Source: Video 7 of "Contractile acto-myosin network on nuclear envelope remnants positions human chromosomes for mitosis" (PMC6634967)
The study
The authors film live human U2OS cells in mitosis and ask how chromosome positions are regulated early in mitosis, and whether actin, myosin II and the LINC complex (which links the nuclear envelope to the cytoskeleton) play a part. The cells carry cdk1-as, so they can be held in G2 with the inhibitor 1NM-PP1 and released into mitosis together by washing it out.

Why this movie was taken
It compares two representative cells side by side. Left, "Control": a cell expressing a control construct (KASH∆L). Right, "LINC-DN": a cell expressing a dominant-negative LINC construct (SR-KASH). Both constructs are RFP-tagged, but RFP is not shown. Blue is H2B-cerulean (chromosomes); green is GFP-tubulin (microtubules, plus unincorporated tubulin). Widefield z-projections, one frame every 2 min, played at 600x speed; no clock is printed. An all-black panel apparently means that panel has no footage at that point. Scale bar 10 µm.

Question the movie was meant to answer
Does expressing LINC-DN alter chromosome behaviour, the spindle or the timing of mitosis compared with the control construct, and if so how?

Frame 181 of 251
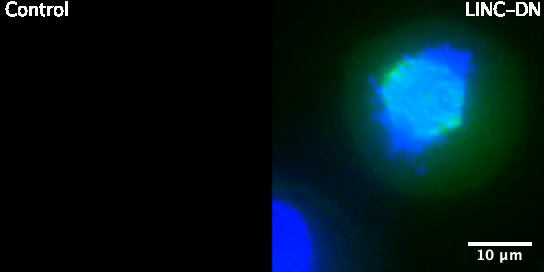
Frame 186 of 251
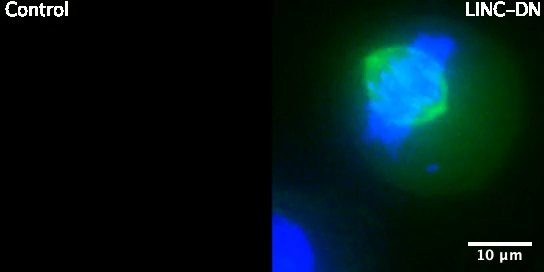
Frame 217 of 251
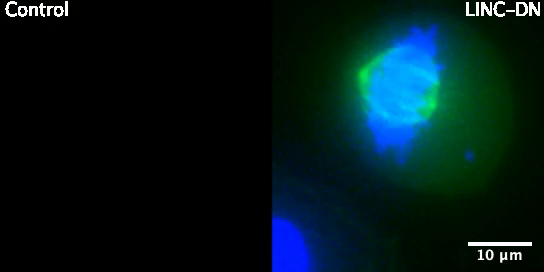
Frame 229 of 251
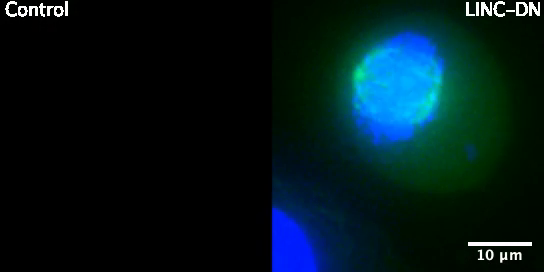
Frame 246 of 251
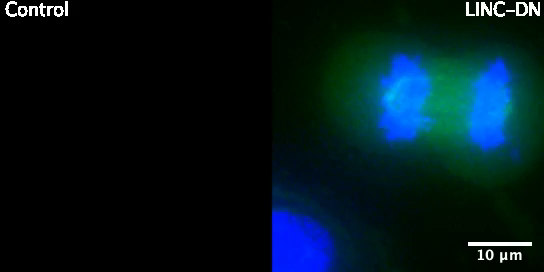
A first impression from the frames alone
A small H2B body stays off the spindle for the rest of metaphase, and anaphase proceeds with it still outside. Seen: a discrete H2B body separates clearly from the main chromatin from frame 181-186, remains several micrometres away, and is still separate when the sisters part at frame 239. Known: one unattached kinetochore can sustain the checkpoint. Inference: it may be an acentric fragment or ectopic chromatin that cannot signal, a chromosome whose signalling faded, or one shielded from microtubules by membrane. It could become a micronucleus, but the movie ends first.

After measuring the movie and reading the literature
Stray DNA body left outside a dividing spindle
In the one LINC-blocked cell filmed here, a small piece of DNA lies outside the spindle while the cell divides, and the authors had already marked it with arrowheads in their figure and counted cells like it.

In the single LINC-DN cell a small H2B-positive body sits apart from the chromosomes through metaphase and is still outside when the sisters part; the single control cell has none. What the body is, and whether it signals to the checkpoint, could not be tested: there is no centromere, checkpoint or membrane marker and no z-stack.

Each real image is held for six file frames, so the event covers twelve images from frame 180. From 186 to 240 the body exceeds every off-plate pixel in the control, narrowly at 228. It is about a micrometre wide, 5-9 um from the chromatin through most of metaphase, about 4 um as the sisters part, and ends near one daughter mass. It lies beyond the pole plane in projection, but well off the spindle axis. No tubulin is enriched on it, a weak test.

The reader's word 'separates' needs care. The body appears as the chromosome mass turns from a rosette to an edge-on plate, so a chromosome already outside may simply have been unmasked. A hook on the plate edge one image earlier leaves late detachment open.

The likeliest identity is a chromosome that never joined the plate. Chromosomes were seen behind the poles of this cell earlier, and with one aperture the body's H2B signal is at least as high as theirs, which speaks somewhat against a small fragment. The comparison is rough, and a fragment is not excluded.

The paper already shows the finding. Figure 5A puts arrowheads on this body at +64 and +78 min, labelled abnormal chromosome segregation. Figure 5E counts chromosomes at the back of the spindle in anaphase among errors more frequent with LINC-DN, and myosin inhibition gives the same classes. The remaining figures showing this experiment add no explanation of the body.

A 2026 follow-up shows an unaligned chromosome becoming a micronucleus after myosin inhibition. Work on ensheathed chromosomes shows, with markers, Mad2 recruitment, delay, then missegregation; there the checkpoint does sense the chromosome. Micronuclear chromatids that do not delay mitosis are also described. Each of the reader's explanations therefore has a precedent, and none is tested here.

The observation is real and ordinary for this paper. Only centromere and Mad2 labelling with z-stacks, in many cells, would settle what is left: chromosome or fragment, left behind or lost late.

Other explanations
Identity rivals:
1) Acentric fragment or micronucleus-derived chromatin without a working kinetochore, about 12%. For: compact, no tubulin enrichment, anaphase proceeds; micronuclear chromatids can misalign without delay. Against: H2B signal as high as the earlier polar objects. Not excluded.
2) Debris or another cell's DNA, about 5%. Against: within the GFP-tubulin cytoplasm and stays with the cell; z unknown.
3) Arm joined to the plate out of focus, about 3%. Against: dark gap of several um in a z-projection through metaphase.
4) Splice, noise or compression, under 1%.
Origin and state, compatible with the main reading:
5) Late detachment from the plate at 174-180, about 20%. For: hook at 174, then a free spot at 180. Against: coincides with spindle reorientation.
6) Endomembrane ensheathing, about 40%. For: position outside the spindle, delay, then anaphase, as in PMC9066052. Against: no membrane marker here; in that paper ensheathed kinetochores do recruit Mad2, so it does not support 'shielded from signalling'.

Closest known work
PMC6634967 (source, opened; nearest): same cell, same body, marked and counted. Left over: only identity, origin and checkpoint state, none of which this movie can settle.
PMC13258745 (2026 follow-up in the same system, opened at passages): pnBB-treated cells enter anaphase with a chromosome behind the spindle; the example shown is missegregated and forms a micronucleus (Fig 1 suppl. 1). Differs in pnBB rather than LINC-DN.
PMC9066052 (opened at passages): chromosomes outside the spindle zone are wrapped in membrane, recruit Mad2, delay, then are missegregated at anaphase. Differs in cell lines and CENP-E inhibitor.
PMC6051344 (opened at passages): micronuclear chromatids misalign without delaying mitosis; covers the non-signalling rival.
PMC6505630, PMC9101661, PMC6359495: abstracts only.

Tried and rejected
Splice/duplicate frames: only the regular 6-frame hold. Noise: the same filter on the control gives smaller maxima, though the weakest body image (24 at 228) only just exceeds the control's largest (22). Other movies as replicates: end before anaphase, puncta. Sister separation of the body at anaphase: two-lobed at 228-234 but single at 240, not claimed. Genome fraction: abandoned, saturation. First brightness comparison used different masks; replaced by one aperture. Tracker at 180: wrong object, replaced. Tracing before 180: edge spots at 132-138 and 162-174 could not be linked.

